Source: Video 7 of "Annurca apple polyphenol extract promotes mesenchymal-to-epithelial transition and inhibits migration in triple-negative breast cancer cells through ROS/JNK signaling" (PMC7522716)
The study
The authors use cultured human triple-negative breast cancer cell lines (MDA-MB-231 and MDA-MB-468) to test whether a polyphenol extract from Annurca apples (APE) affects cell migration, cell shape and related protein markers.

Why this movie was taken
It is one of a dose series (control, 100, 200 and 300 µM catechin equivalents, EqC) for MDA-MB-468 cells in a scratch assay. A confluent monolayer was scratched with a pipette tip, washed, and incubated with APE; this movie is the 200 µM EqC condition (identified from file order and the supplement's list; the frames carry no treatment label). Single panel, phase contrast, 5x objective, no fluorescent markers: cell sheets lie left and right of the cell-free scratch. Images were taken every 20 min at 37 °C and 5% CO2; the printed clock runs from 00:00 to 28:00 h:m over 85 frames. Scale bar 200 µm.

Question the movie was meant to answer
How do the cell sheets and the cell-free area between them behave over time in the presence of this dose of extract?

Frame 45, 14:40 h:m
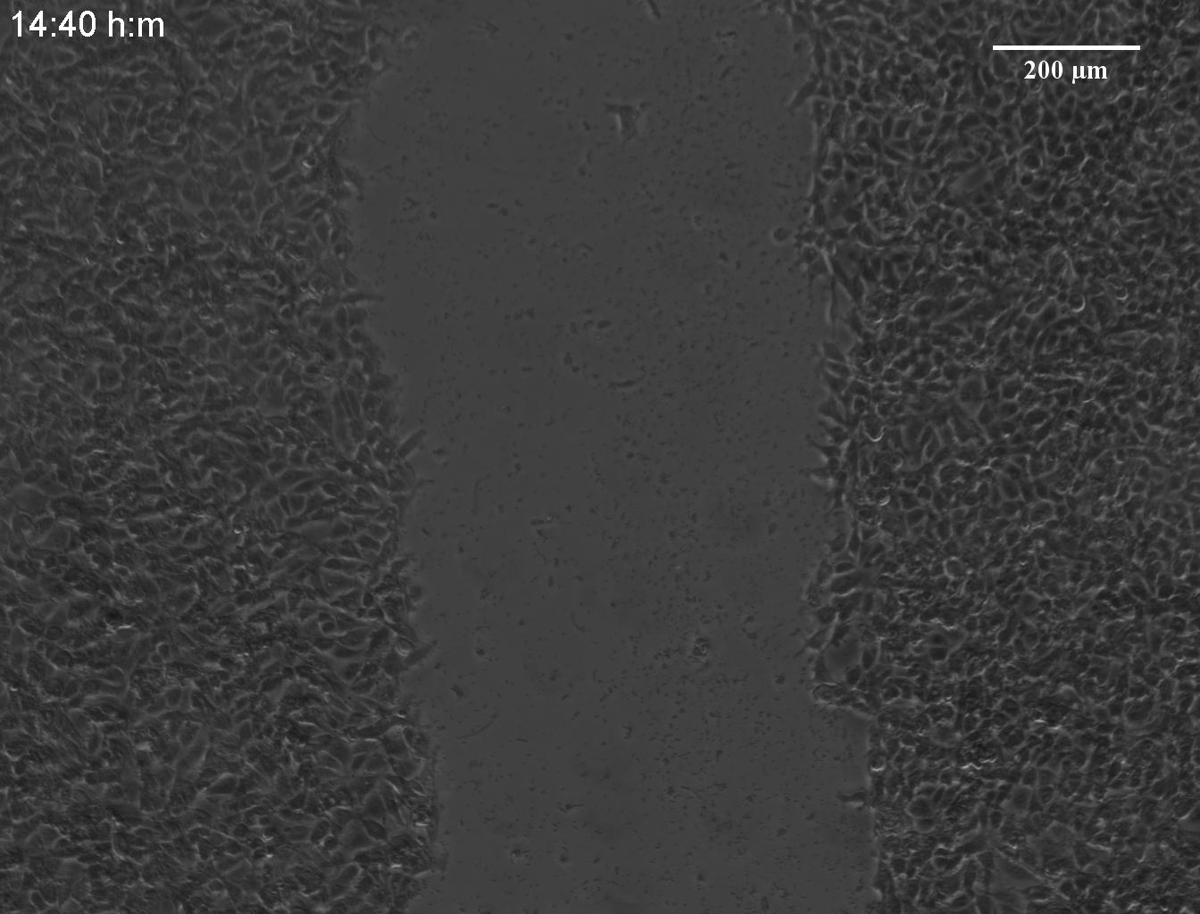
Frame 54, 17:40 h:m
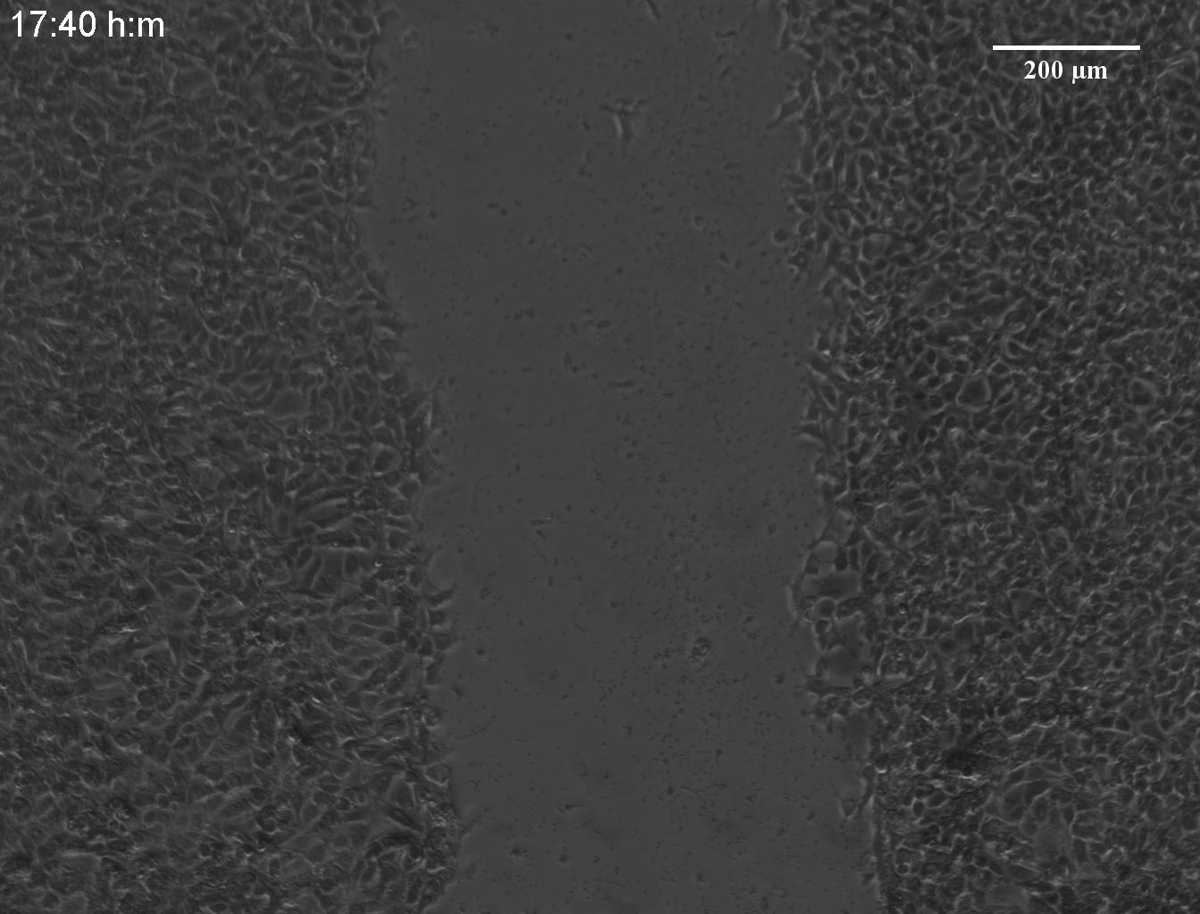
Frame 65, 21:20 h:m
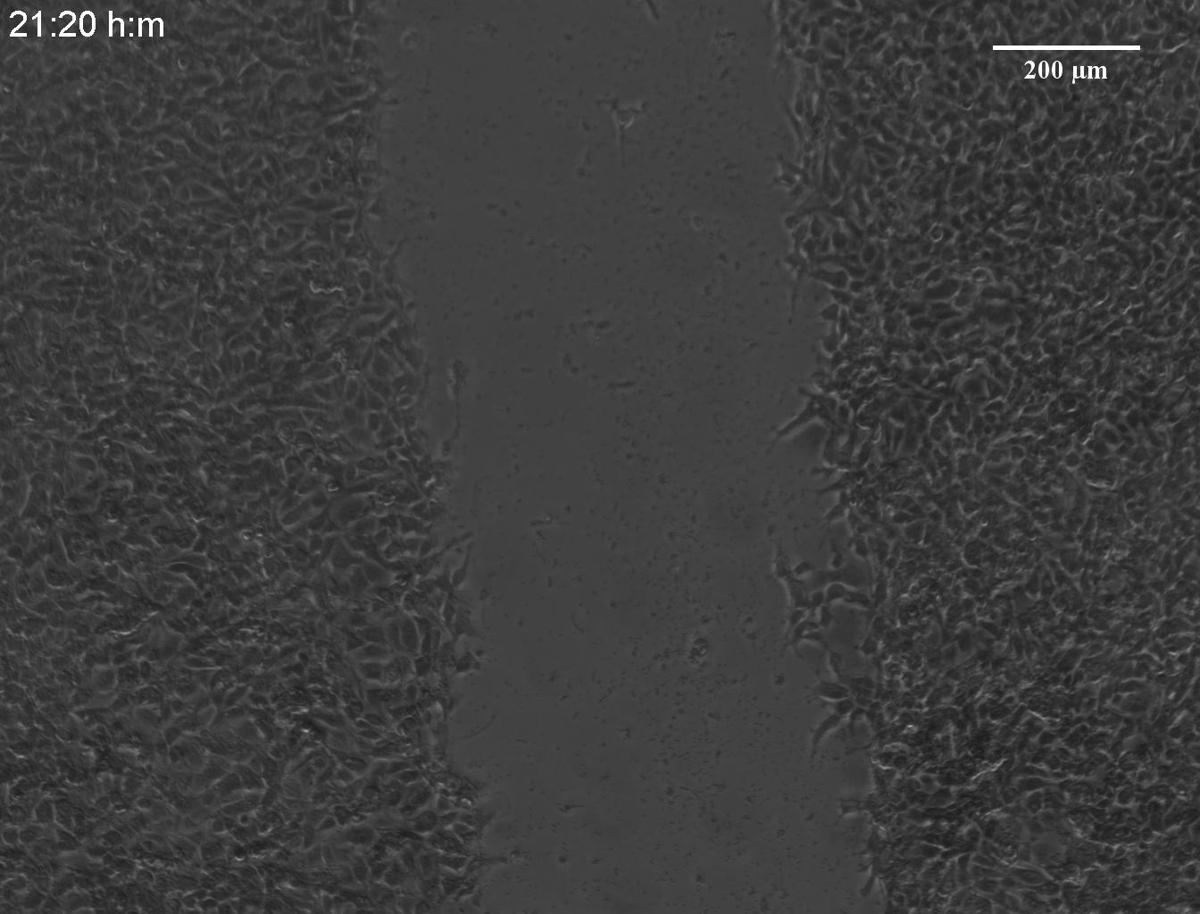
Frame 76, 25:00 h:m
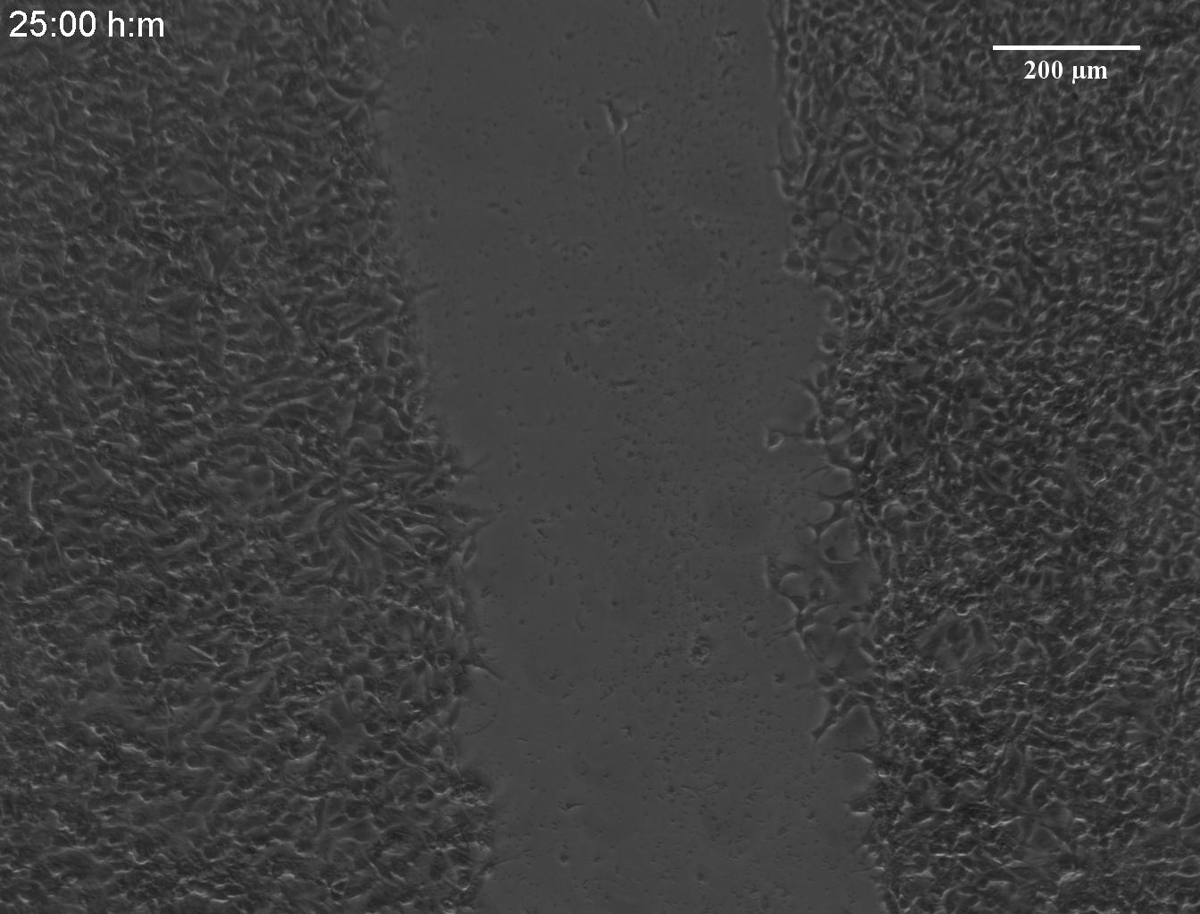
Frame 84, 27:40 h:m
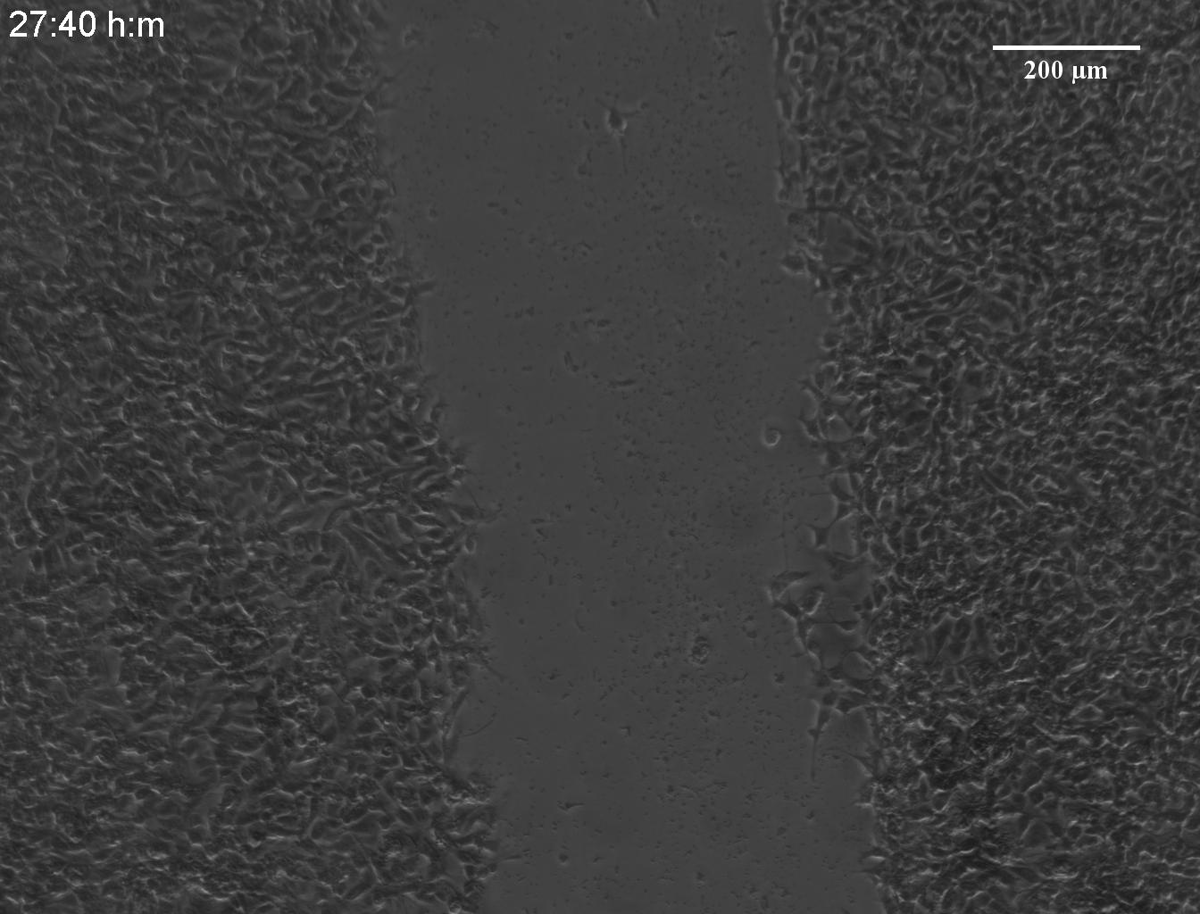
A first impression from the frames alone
The right front splits into very thin, wide cells framed by narrow branched strands, and net advance stops there. Seen: one broad smooth patch at 14:20-15:00, several by 16:00-17:40, then enlarging smooth areas between thin strands. The outer tips are held for hours with little net advance after about 17:00. The areas keep faint rounded edges and look darker than bare substrate, so thin cells are more likely than holes (inference). Notes report similar flat cells in untreated and 100 µM movies, so the shapes alone are not an extract effect. What is unexplained is why spreading and gripping stop being converted into advance here. One guess is local loss of coupling between grip, contraction and followers; another is two coexisting cell types, wide flat and narrow contractile.

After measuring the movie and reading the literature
Flat border cells alone do not stop sheet
Very wide, thin cells framed by narrow branched cells do appear along one wound edge late in the movie, but all four quarters of that edge stop, and similar cells sit on an untreated edge that keeps moving, so the cells alone do not account for the stop, whose cause is untested.

Untested first: what stops the edge cannot be settled here. There are no membrane or nuclear labels, no perturbation, and one movie per dose; my tissue-flow measurement does not identify the cause.

The first reader saw the cells correctly. From 14:20 a smooth patch appears in the right border, others join it, and by 22-28 h a stretch is made of very thin, wide areas framed by narrow, dark, branched cells (1, 18). In 8 of 8 sampled readings these areas were darker than bare substrate, and some have a darker centre, so most are cells rather than tears (17, 22).

The stop is real too. After drift correction the shelf quarter slowed from 5.5 µm/h to 3.3 at 14-17 h and -2.5 over 17-28 h (16). But 4 of 4 quarters of the right edge ended between -2.5 and 0.6, and two had dropped to 1.2 and 0.5 while the shelf still moved. So the stop is a property of the edge as a whole, if deepest at the shelf. The left edge advanced longer, but it also slowed, to 0.9-2.0 in its lower half in the last six hours (16).

Other MDA-MB-468 movies disagree about a link. The untreated right edge has large flat cells and still advanced in 8 of 8 bands, 4.1-13.1 µm/h (12, 22): the cells are not sufficient to halt an edge. The 100 µM right edge has a flat-cell strip and stalls (11, 16); 300 µM has few and advances (13, 16), which would fit a link among treated movies. Over 64 bands, smooth area did not track speed, but the detector misses flat cells at 100 µM and picks up loose spaces in control (22).

Tissue behind the right edge showed little or no inward flow, yet this was so even while the edge advanced (29). It therefore cannot show that followers ran out, and the tracker reads low in control. Giant cells exist in the 100 µM sheet at frame 1 (7), so some predate long extract exposure.

My reading, at about 55%, is a general late slowdown with a minority of large spread cells exposed at a thinned border. Local uncoupling by flat cells remains possible at about 15%.

The source paper plots the late plateau for treated MDA-MB-468 (Fig 1c, 19) and large flattened cells in treated MDA-MB-231 (Fig 6, 24), never joined in passages read. Slow giant cells are documented in MDA-MB-231 (36). The videos break the plotted dose order (16), so a single field is not a dose effect. This is largely ordinary; only the border description in MDA-MB-468 is left as new.

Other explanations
1) Flat cells locally uncouple grip from advance (about 15%). For: shelf goes from 5.5 to -2.5 µm/h as they enlarge and is the most negative quarter; 100 µM right stalls with a flat-cell strip (-0.3 at 22-28 h), 300 µM with few does not (11, 13, 16). Against: other right quarters stall too; untreated edge advances with flat cells. 2) Flat cells pull the border forward while the rear sheet stays, so advance ends when spreading ends (about 10%). For: front advanced early with little rear inward flow (29). Against: tracker uncalibrated; no steady band widening (29). 3) Extract-induced flattening, as in MDA-MB-231 SEM (24) (about 10%). Against: present untreated, sparse at 300 µM (12, 13). 4) Smooth areas mainly holes (about 5%). Against: 8 of 8 sampled readings darker than substrate (22); unsampled bright ones open. 5) Drift, focus or display artefact (under 5%): drift corrected, debris sharp (14, 17). Two cell classes, wide and narrow, is compatible with several of these and untested.

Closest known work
Nearest: PMC7522716 (opened; source): closure plateau, and large flattened cells after extract in MDA-MB-231; not joined to a border or stall. PMC6085392 (opened, 36): polyploid giant cells are 2-5% of MDA-MB-231, about 6-fold larger in area, slower but more persistent; differs in line, sparse culture, no wound; ploidy is unknown here. PMC6110746 (opened, 34; only its reference list came back, so content rests on the abstract, 27): follower mechanics select leaders. PMC13624361 (opened, 35): MDA-MB-468 lineages; nothing on flat border cells in passages returned. PMC11354328 (abstract only, 26): drug-induced giant cells in MDA-MB-231. Left as new: only the description of a flat-cell border with narrow framing cells in MDA-MB-468 wounds.

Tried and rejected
First edge tracer leaked at image borders (5); second gave no output (10); a row-wise tracer checked by overlay replaced it (14, 16), still noisy at the upper left. Shelf band-width shows no steady widening (29). Smooth-area correlation was null but the detector is imperfect (22). Simple dose dependence of flat cells is not seen by eye: present at 0, 100, 200, sparse at 300 (11-13), one movie each. Follower exhaustion, given as the cause in my first draft, is withdrawn: the flow measurement does not time the stall (29).

